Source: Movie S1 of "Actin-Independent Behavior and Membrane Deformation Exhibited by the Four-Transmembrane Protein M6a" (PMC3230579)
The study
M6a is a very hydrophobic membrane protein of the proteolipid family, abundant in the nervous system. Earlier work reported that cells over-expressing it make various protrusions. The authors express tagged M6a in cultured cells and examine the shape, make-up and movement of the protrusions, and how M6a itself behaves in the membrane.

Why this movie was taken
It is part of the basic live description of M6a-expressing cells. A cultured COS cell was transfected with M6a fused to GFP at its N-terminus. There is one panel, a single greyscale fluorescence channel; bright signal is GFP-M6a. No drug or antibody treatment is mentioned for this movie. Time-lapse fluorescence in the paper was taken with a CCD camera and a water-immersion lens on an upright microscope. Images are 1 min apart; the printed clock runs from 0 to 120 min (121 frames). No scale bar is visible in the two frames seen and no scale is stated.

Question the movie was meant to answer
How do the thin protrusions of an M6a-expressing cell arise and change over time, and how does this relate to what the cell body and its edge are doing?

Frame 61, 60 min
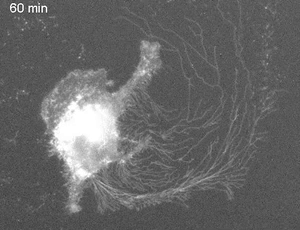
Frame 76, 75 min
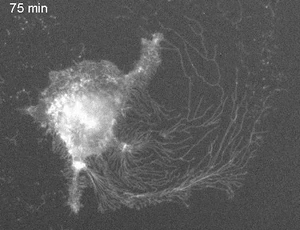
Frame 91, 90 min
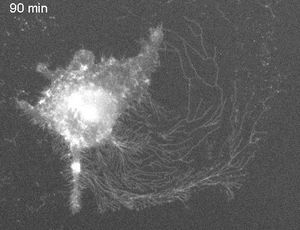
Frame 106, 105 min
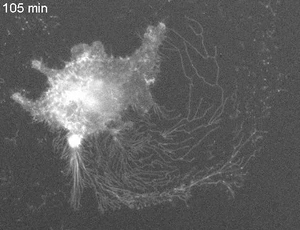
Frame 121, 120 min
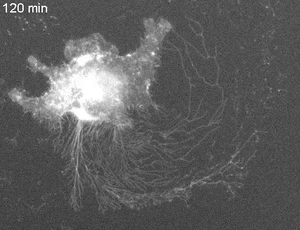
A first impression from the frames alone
Branches may be made live when thread roots slide together at the retreating edge. Seen: at about 102-109 min several separate bright threads fan from the knot. By 116-120 min the cell-end stretch looks like one or two thicker strands that divide farther out. The older bundle and the mid-rear fans have the same polarity, with stems toward the cell and branches away from it. Inference: neighbouring membrane tethers slide along the edge and fuse or zip at their roots as the cell withdraws. Each merger would leave a fork, so a branching tree could form with no tip branching or outgrowth. This could explain the oldest arbours, whose origin the notes leave open. Membrane tethers pulled from one surface are known to coalesce under tension.

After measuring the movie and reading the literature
Two trailing threads close into one forked thread
Behind one cell pulling in its trailing foot, one pair of neighbouring membrane threads closed up over about ten minutes and left a Y-shaped fork, but their roots were not seen sliding together and this single event does not explain the whole branched trail.

What cannot be settled comes first. This is one thread pair in one cell, seen in one of two foot retrievals and not measured in any of three other movies. The proposed cause, roots sliding together along the cell edge, came out against: three bundles are present near the root early, middle and late, and the right-hand one first moves away. Fusion, tension and any special role of M6a are untested.

What is seen is a narrower event. As the M6a-expressing COS cell pulls in its lower foot (about 99-105 min), threads are left between the cell end and the substrate. Two central strands, 2-3 pixels apart, are separate in frames 107-113. By frames 119-121 they form a single central strand over y=166-174 and are two again from y=176 outward. The valley between them falls from 31 to 11 grey levels at y=168 and from 30 to 7 at y=176, while at y=188-192, in the same frames, it deepens. Loss of focus cannot do both. Closure runs overall from the cell side outward, though it flickers from frame to frame, and the brightest point moves to beside the fork while the cell edge retreats the other way. Two straight threads with a common receding root should spread at a fixed place; these close (arithmetic).

Zipping of the free shafts is the best account for this pair, about 65%. Against it, a weak strand remains cellward of the new stem, so a crossing or a contact of limited length is still possible, about 20%. The stem's light falls 15-30%, which does not separate one fused tube from two stuck together.

The extension to the whole trail is weak. Fork direction is mixed: 9 to 5 toward the cell in the fresh bundle, 6 to 0 in the outer old bundle, but 5 to 8 in the lower rear. The earlier bundle opens toward the cell in frames 50-60. Much fine branching seems inherited from the foot's side spikes.

The source paper uses this movie to show that tubules form as retraction fibres. Its text and Figures 1-6 show branched tubules and swollen branch points but not how branches arise. The nearest paper opened, PMC11900186, joins two tubes pulled from a vesicle into a Y and describes branched retraction fibres. What is left as new is one live example near the resolution limit, worth repeating at higher resolution with a control lacking M6a.

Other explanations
1. Two intact tubules stuck side by side, not fused. A version of the same motion, not excluded; about 40% given that zipping is right. For: light loss below half. Against: bright spot beside the fork suggests a junction.

2. Threads crossing, or touching over a limited stretch and parting again cellward (about 20%). For: weak strand at x=73-74, y=158-164, in f114-121. Against: the stem at y=158-164 keeps x=77 throughout, and the weak strand is far dimmer than the stem.

3. Focus or overlap artefact (about 5%). For: separation only 2-3 px. Against: distal strands in the same frames become better resolved; sharpness steady.

4. Straightening under pull, without contact (about 5%). For: the cell end is withdrawing. Against: shared-root geometry predicts widening.

5. Other, unresolved third strand fading (about 5%). For: summed light falls.

For the wider trail: forks inherited from the foot's side spikes and anchors. For: the foot carries spikes before retrieval and fine distal branches appear in place with it. Does not explain the new fork. Outgrowth of side branches: not seen in the fresh bundle, where distal strands stay put.

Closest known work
PMC11900186 (opened at matched passages), the nearest: says retraction fibres are extensively branched with three-way junctions, and makes such a junction by bringing together two tubes pulled from a plasma-membrane vesicle until they coalesce, citing Cuvelier et al. 2005, Biophys J (not found by search, not opened). Bulges form mainly at junctions. Same: two tubes of one membrane come together into a Y with a swelling near it. Different: tubes moved by optical trap; here they close behind a moving cell, fusion unproven. Left as new: one live example in M6a retraction tubules.

PMC7617726 (opened at matched passages): review; migration patterns give branched retraction fibres. No live merger in passages read.

PMC2910478 (opened at matched passages): lateral filopodia collide and fuse. Different: actin bundles at a leading edge.

PMC3230579 (source, opened): static branches and swollen branch points only.

PMC6131581 (search listing only): M6a filopodia, not opened.

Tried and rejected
- Automatic fork tracking failed: the narrow window cut off the left strand, so its distal control read zero. Redone with the full window.
- Two-Gaussian fits cellward of y=164 in late frames pick up another strand; not used. That strand was then followed with peak lists.
- Fork polarity depends on threshold; noise region gave 0-1 forks; indicative only.
- Summed intensity could not decide fused from side by side.
- Same event sought in the first foot retrieval (f34-94): strands fan toward the cell from a fixed stem, no clean zip: 0 of 1.
- S9 contacts are transient and not counted.
- The straight-thread prediction was also coded in a check, but its output was truncated, so it rests on hand arithmetic.

